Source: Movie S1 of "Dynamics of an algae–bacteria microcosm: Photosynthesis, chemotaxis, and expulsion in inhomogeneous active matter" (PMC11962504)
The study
The authors mix the motile bacterium Bacillus subtilis, which needs oxygen, with a flagella-less, nonmotile mutant of the green alga Chlamydomonas reinhardtii (CC477, bld1-1), which makes oxygen when lit. The mixture, initially uniform, is sealed in a chamber 300 µm deep. They film and model how the two populations behave under local illumination.

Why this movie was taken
It shows the lower of the bacterial concentrations used (1 × 10^8 per cm3, with 5 × 10^6 algae per cm3) under continuous light from a central shaft. The methods give the shaft a mean radius of 220 µm; the caption says it extends from the image centre up to 440 µm, perhaps meaning the diameter. Left: epifluorescence of bacteria expressing the yellow fluorescent protein mVenus, shown in orange. Right: brightfield, algae as dark bodies, mostly in pairs. The panels have different magnifications; each has a 0.1 mm scale bar. Printed clock 0 to 55 min, 12 frames, so probably 5 min apart.

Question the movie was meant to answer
How, if at all, do the distributions of bacteria and algae change over time under the light shaft?

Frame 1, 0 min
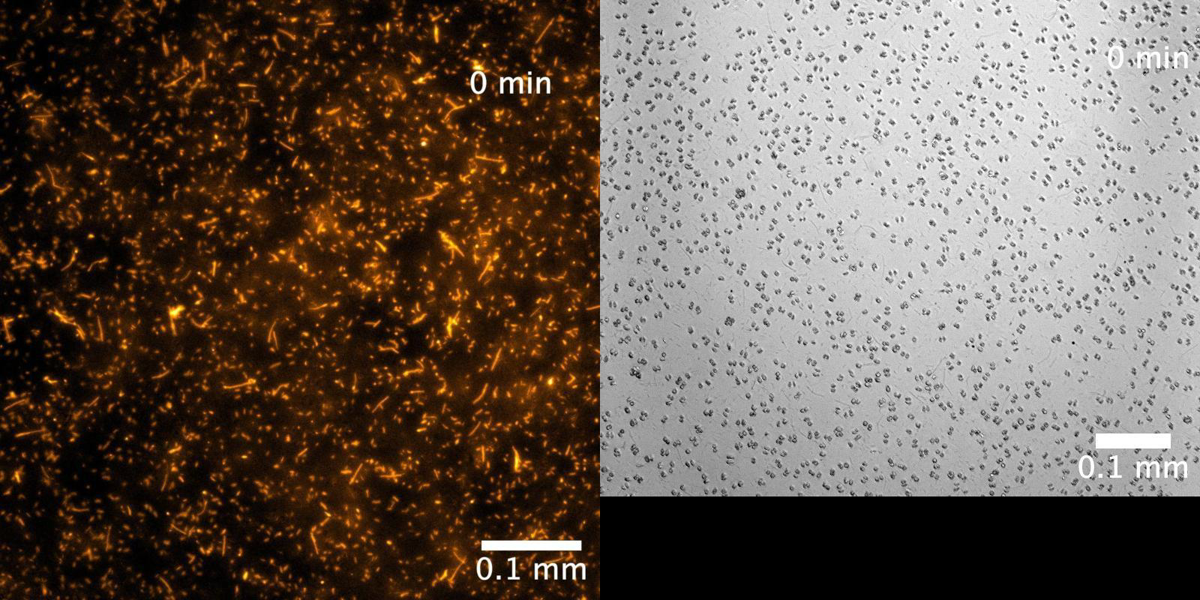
The two partners are coupled through oxygen. Lit *Chlamydomonas* release it by photosynthesis, while *Bacillus subtilis* respires it and, as known from other work, swims by runs and tumbles biased toward favourable oxygen levels (aerotaxis). In the sealed chamber, bacteria and unlit algae should draw oxygen down, so the shaft could become a local oxygen source. Small molecules diffuse a couple of hundred micrometres in tens of seconds, but the bacterial population needs minutes to redistribute. The bld1 algae have no flagella and cannot swim to or from light; any displacement must come from flow, sedimentation or pushing by bacteria. The experiment asks whether the bacteria gather at the light, and whether that moves the algae.

At the start the coculture is still close to mixed. mVenus-labelled bacteria lie throughout the field, mostly as short single rods, with some long rods or chains and a few bright clumps; the diffuse glow is probably cells above or below focus. The patchiness, including sparser areas toward one side, shows no ring or peak centred on the light. The algae are similarly scattered, mostly in pairs, probably daughters that stayed together after division, with no cleared zone. A single frame cannot show swimming or oxygen levels, so this is the baseline.

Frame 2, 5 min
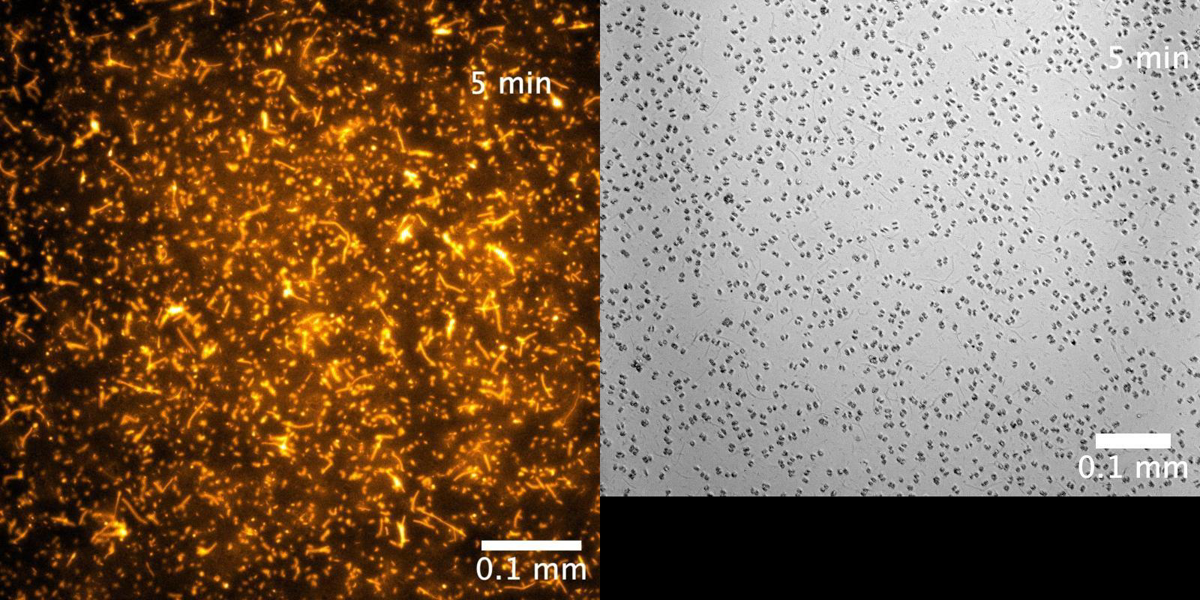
The bacteria are probably beginning to gather in the light, with lit algae supplying oxygen and aerotaxis biasing swimming toward it; in controlled gradients *B. subtilis* swims toward the highest oxygen available (PMC5516866). After five minutes, single mVenus-labelled rods in focus are about a fifth more numerous in the middle but almost unchanged around it, which is the best sign of recruitment. The overall brightness and the diffuse glow have roughly doubled across most of the field, only slightly more in the middle. The fluorescence field is only about 600 µm wide, so the shaft covers much of it, and recruits from outside could raise the whole view.

Five minutes is too short for growth to explain this, but enough for a modest swimming bias to carry cells a few hundred micrometres. Part of the general brightening may not be new cells: chains and clumps also look brighter and thicker, and the rods are softer, so a shift in focus or oxygen-dependent mVenus maturation could contribute.

The algae stay scattered, mostly in pairs, with no clear central void, so bacterial redistribution appears to come first.

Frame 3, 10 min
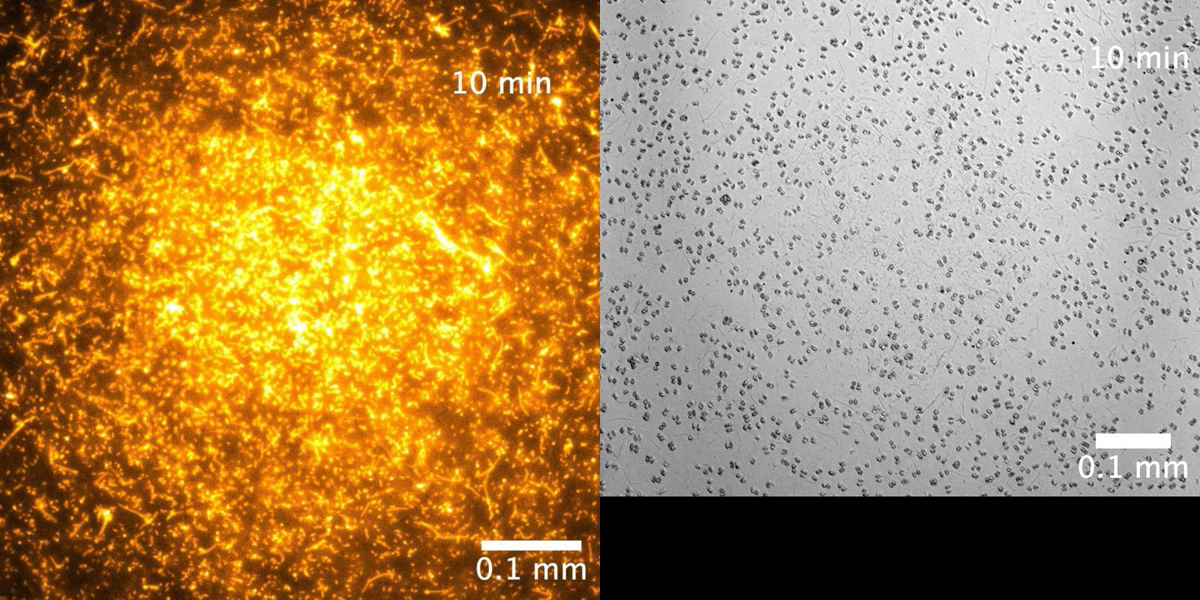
The bacteria have now clearly gathered in the lit region, most likely by aerotaxis toward oxygen from the illuminated algae. mVenus-labelled cells form a crowded central patch about 400 µm across, fading outward. It is close to a 440 µm-wide shaft, supporting the caption's figure as a diameter.

Individual rods are packed much more tightly in the patch, which neither growth in five minutes nor oxygen-dependent mVenus maturation would produce. The surrounding zone has brightened too, to roughly twice its level five minutes ago, so the patch was not filled by draining its immediate neighbours: many recruits probably came from beyond the view or from other depths, and some may still be on their way inward. Short rods dominate the patch while long chains still stand out around it; single cells may be the better swimmers, though crowding could hide chains.

The algae remain scattered in pairs with no clear central void, so bacterial accumulation precedes any obvious algal displacement.

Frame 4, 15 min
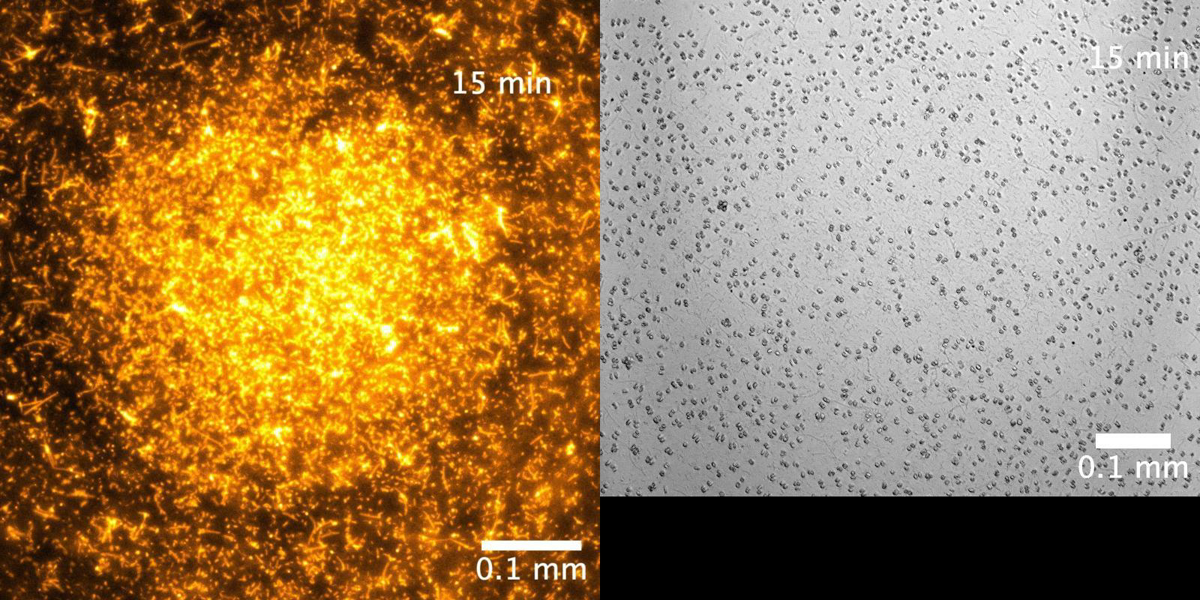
The bacteria are now sorting between the lit region and its surroundings, probably because swimmers near the edge keep moving up the oxygen gradient. The mVenus-labelled patch is about 400 µm across, still close to the shaft's width, but fuller and rounder. Its margin is sharper, especially on one flank, where the adjoining zone has thinned and darkened. Nearby cells therefore now seem to supply the patch, whereas at 10 minutes the surroundings had not emptied.

The core is no brighter than before, so the main change is filling toward the edge. Accumulation may be nearing a balance between inward bias and random swimming, though dense fluorescence measures cell number poorly. Long chains remain conspicuous in the thinned zone, strengthening the idea that short single rods respond best; in *B. subtilis*, chains are often nonmotile.

The algae look somewhat sparser centrally than toward the periphery, possibly the first sign of displacement, but their distribution was already uneven and many pairs remain in the light.

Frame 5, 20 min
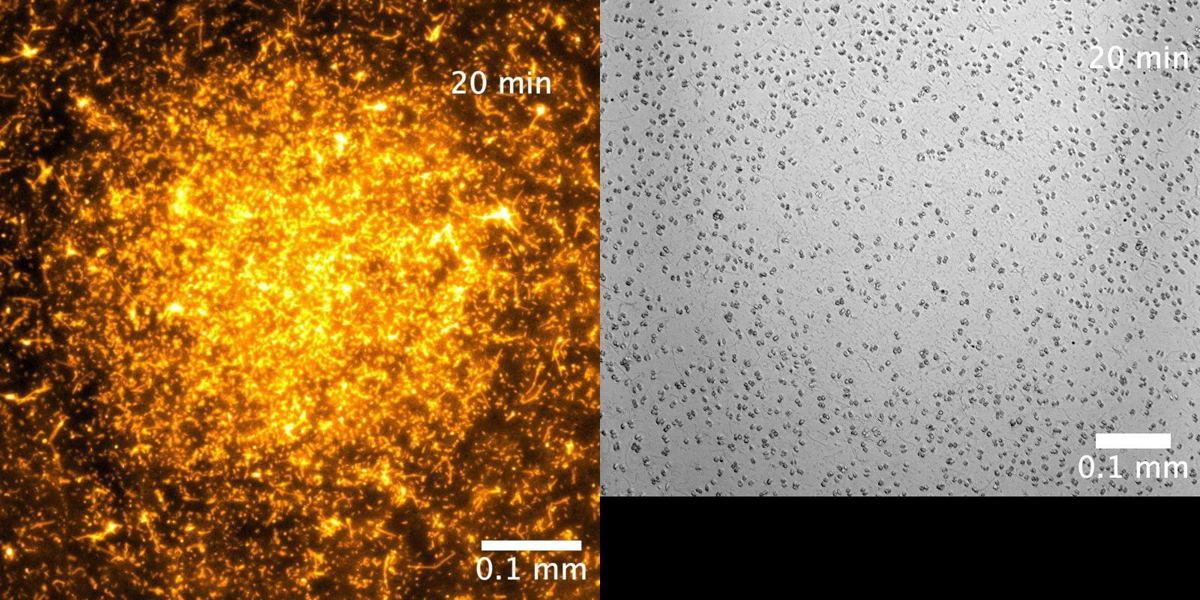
The bacteria now hold a nearly steady patch, while the algae are clearly leaving it. The mVenus-labelled crowd is still about 400 µm wide and slightly dimmer at its core, consistent with inward aerotactic bias and random swimming being close to balance. The surrounding zone has thinned a little further, leaving mostly sparse rods and conspicuous long chains, so nearby swimmers are probably still being drawn in. At the patch edge one bundle of chains has become a clump more than twice its earlier size without moving away, so bacteria there are probably sticking together.

Algal thinning is no longer tentative: within about 200 µm of the centre nearly 30% of the algae counted at the start have gone, with losses on every side. Just outside, algae are about a third denser than at the start, so they have been shifted sideways into a collar rather than simply lost from focus. These cells cannot swim, so the crowded bacteria are probably jostling or stirring them outward, as swimming bacteria are known to disperse passive particles (PMC9145994). Slow flow could contribute. If thinning continues, the lit region would lose part of its oxygen source.

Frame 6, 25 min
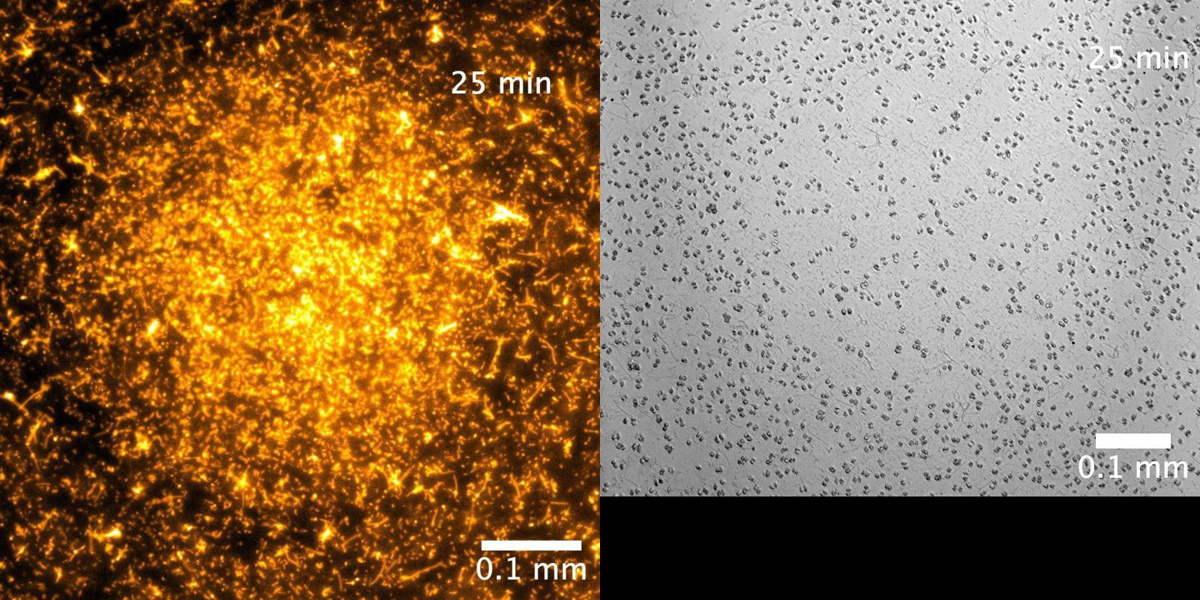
The bacterial patch has stopped building and may be past its fullest, which weakens the earlier idea of a simple steady balance. The mVenus-labelled crowd is still roughly 380 µm across, but it is dimmer and more broken: gaps have opened among the rods, the densest cells are confined more to the middle, and the margin grades outward more raggedly. Oxygen-seeking swimmers are probably less strongly held, perhaps because fewer lit algae supply oxygen while the crowd keeps respiring. Bleaching could dim the signal but would not open gaps; cells shifting in depth could.

The algae inside the light change little in number over these five minutes, with losses of about 30% since the start holding on most sides. The collar just outside is denser again, now more than 40% above its starting density, so algae near the border probably still drift outward. Slow, incomplete clearance fits weak, repeated pushing by bacteria better than a rapid sweep. The bright bacterial clump at the patch edge has turned and grown but stayed within a few micrometres, so no outward flow carries it along.

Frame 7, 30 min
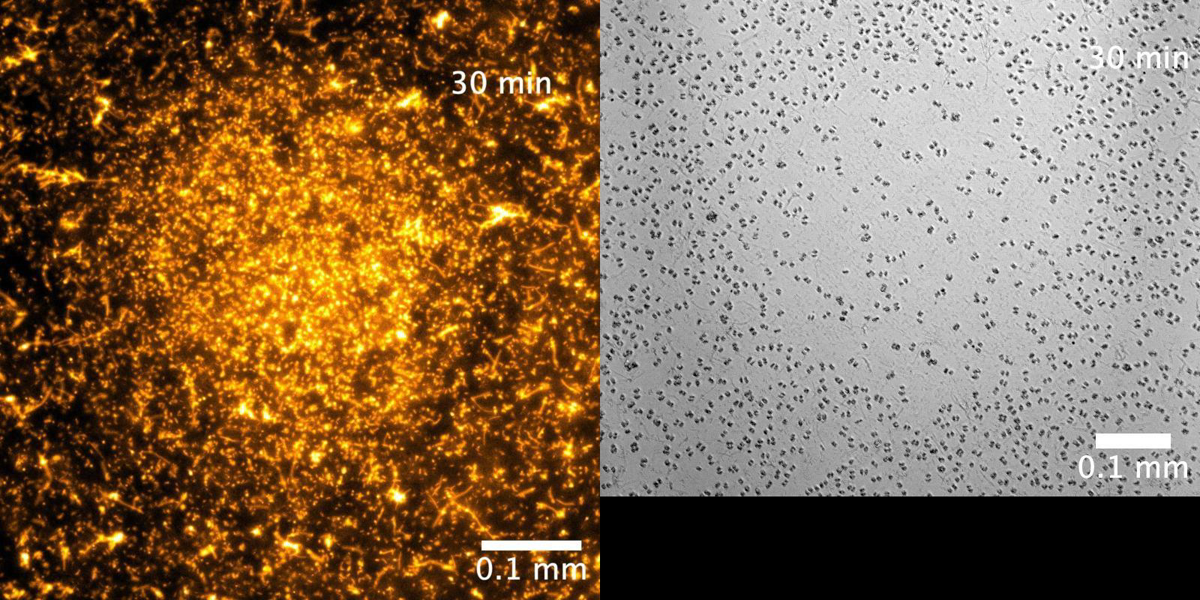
The bacterial crowd is now dispersing, probably because the oxygen peak that held it is weakening as fewer algae remain in the light. The mVenus-labelled patch has shrunk to roughly 340 µm across and dimmed. Individual short rods can be told apart where they were packed together, wider gaps separate them, and the haze from cells above and below focus has dropped, so bleaching alone is not enough. The surroundings have not filled, so departing cells may be spreading thinly, leaving the view or joining the clumps that keep enlarging outside the patch. A shift in depth remains possible, and lower oxygen could also slow swimming, which still frames cannot show.

The algae take another clear step outward. About one in six of those left within 200 µm of the centre has gone in five minutes, most from the upper half, while the collar outside stays dense and its outer part fills. Expulsion therefore continues while the bacterial crowd, though thinning, is still several times denser than its darker flanks. The clump at the patch edge has again barely moved, which argues against a bulk flow.

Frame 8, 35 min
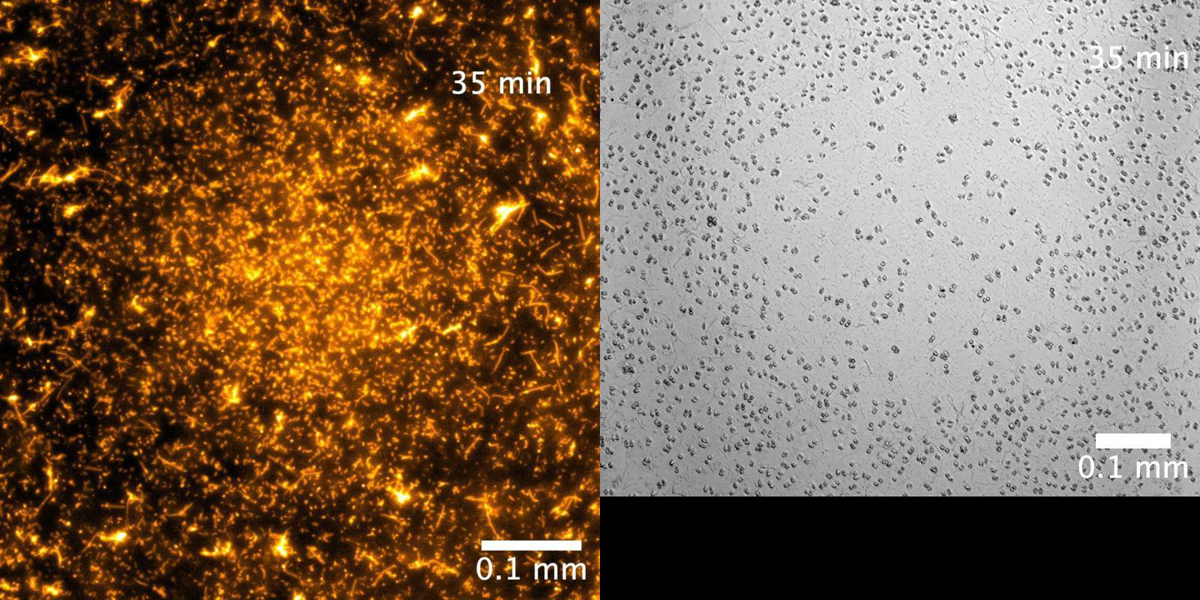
The bacterial crowd keeps dispersing, in line with a weakening oxygen peak that no longer offsets random swimming. The mVenus-labelled patch is still two to three times brighter than its surroundings, but it is ragged and dimmer, with a densest core about 250 µm across. Dark gaps run through former crowded areas, and most short rods can be seen singly. Several bright clumps and long chains outside the core stay almost in place, so a bulk flow sweeping everything outward is unlikely; motile single cells are probably leaving on their own. The periphery still has not filled, so they may be spreading beyond the view or to other depths.

The algae's contrast has changed, so a small focus shift may contribute; slower swimming would also blur rods less.

The algae retain a sparse centre and dense collar, with scattered pairs persisting; the centre has emptied slightly further, to a little over half its starting number. The depletion has not refilled as the bacteria leave, as expected for cells that cannot swim back, so oxygen production in the light probably stays low.

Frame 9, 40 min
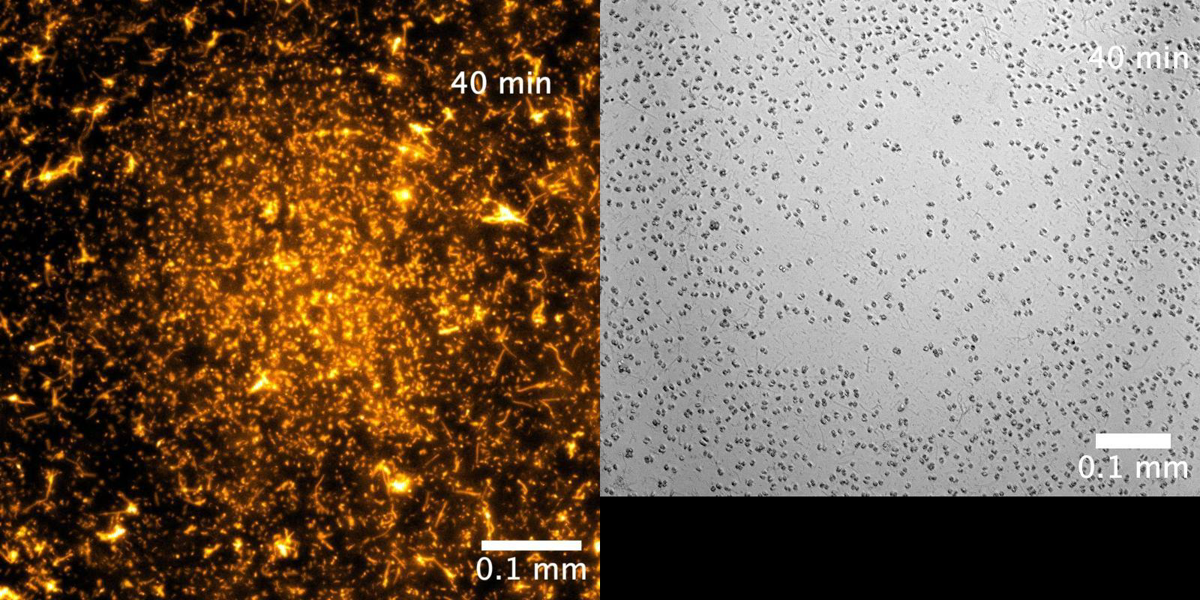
The bacterial crowd has nearly stopped dispersing, so some inward bias probably persists: algae remaining in the light may still supply enough oxygen to hold a smaller crowd. The mVenus-labelled patch is still a ragged area roughly 300 µm across, about as dense as five minutes ago, and its flanks have darkened slightly, so it stands out at least as well. This weakens the 35-minute picture of an oxygen peak too weak to offset random swimming. Short rods still fill the patch while chains dominate the dark surroundings, as expected if motile single cells are the ones responding. Rods in the core look more unevenly grouped, perhaps from local crowding or a small change in focus.

Several bright clumps have turned or shifted by up to tens of micrometres without a common outward direction, suggesting local jostling. The algae barely change: the sparse centre persists, with scattered pairs still in the light.

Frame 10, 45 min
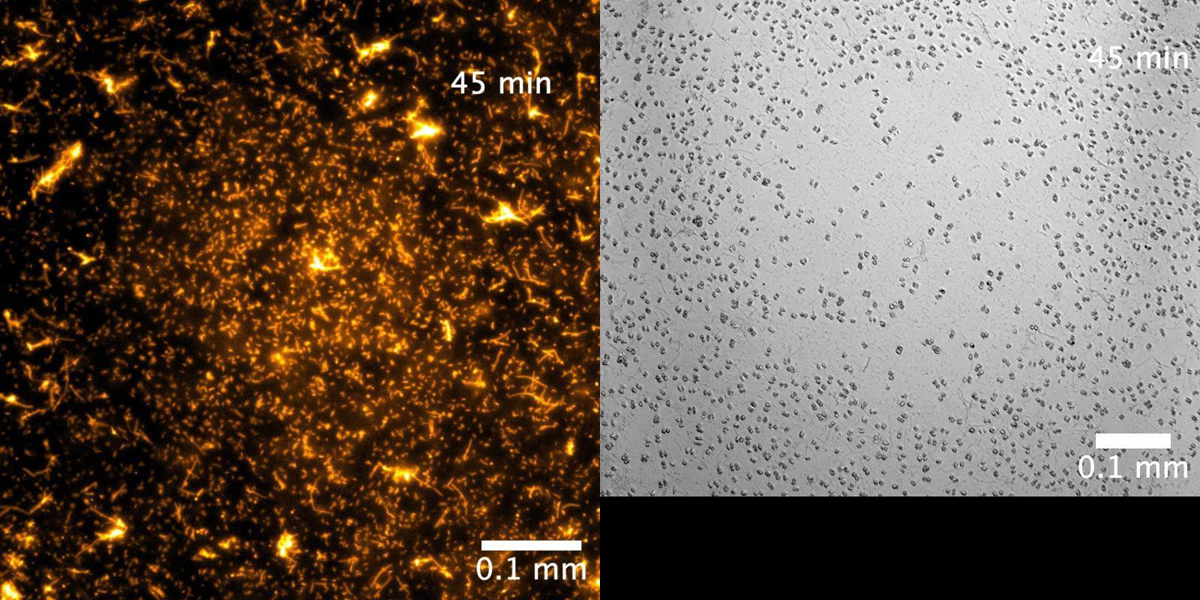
The bacterial crowd is thinning again, so the near-halt at 40 minutes now looks like a brief pause or focus change rather than a stable smaller crowd. Short mVenus-labelled rods in the lit region are more widely spaced and mostly separable, and the densest core has lost its packed groups and much of its haze. A broad excess of single rods remains, still about one and a half to two times the density of the chain-rich surroundings. The oxygen peak is therefore probably shallower but not gone, with remaining lit algae sustaining an inward bias. The rods also look slightly sharper, so a small focus shift may exaggerate the loss.

A bright clump now stands near the middle, probably one that drifted or came into focus. Several outside the patch have stayed almost in place and have grown, so part of the bacterial population is probably held in aggregates there.

The algae have thinned a little more, chiefly in the upper part of the lit region, leaving fewer than half the starting number within about 200 µm of the centre. Some central pairs have barely moved. Fewer bacteria should push them more weakly, yet displacement has not stopped, and without flagella the algae cannot swim back to restore the oxygen source.

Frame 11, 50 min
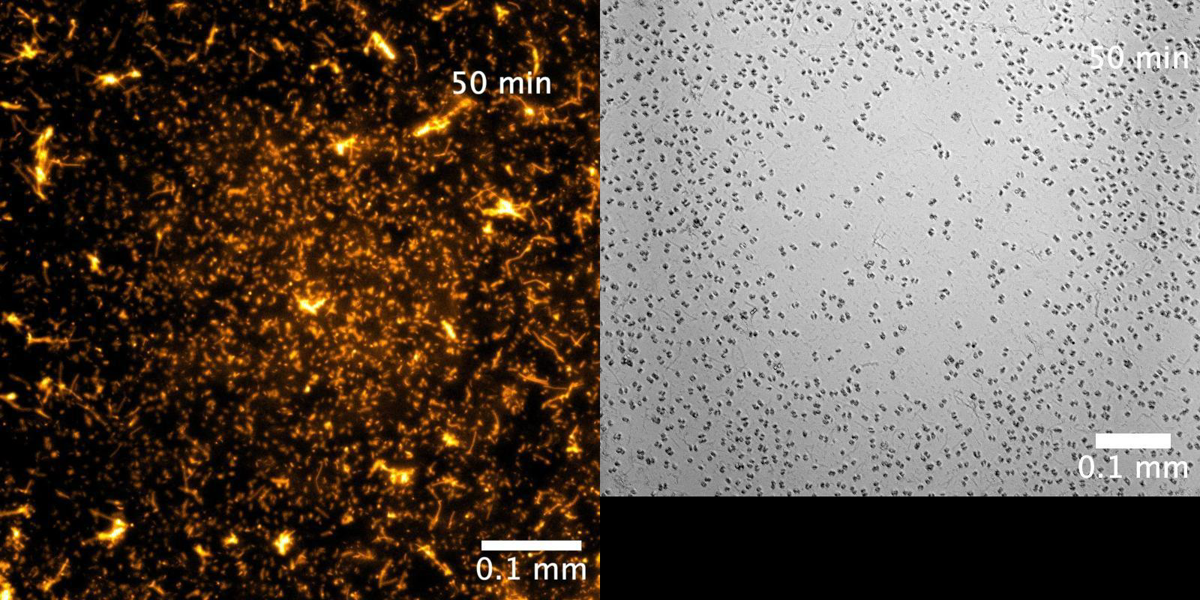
The bacterial crowd keeps loosening slowly, as expected if the oxygen source in the light stays weak. Short mVenus-labelled rods still form a broad, faint excess in the lit region, but they are somewhat sparser and the background haze is lower. The flanks are dark and rich in chains rather than filled by departing rods. The rods also look blurrier than five minutes ago, so part of the dimming is probably a focus change. The persisting excess suggests that a slight aerotactic bias remains.

The algae still leave a sparse zone roughly 400 µm across, close to the shaft's width, within a dense surround. Some central pairs have shifted a little, but others hold their places and there is no clear refilling, so displacement is now slow. Inside the patch, what is probably the same central clump has moved about 40 µm, while one at the patch edge has hardly moved. That fits local stirring by the remaining swimmers better than a shared outward flow.

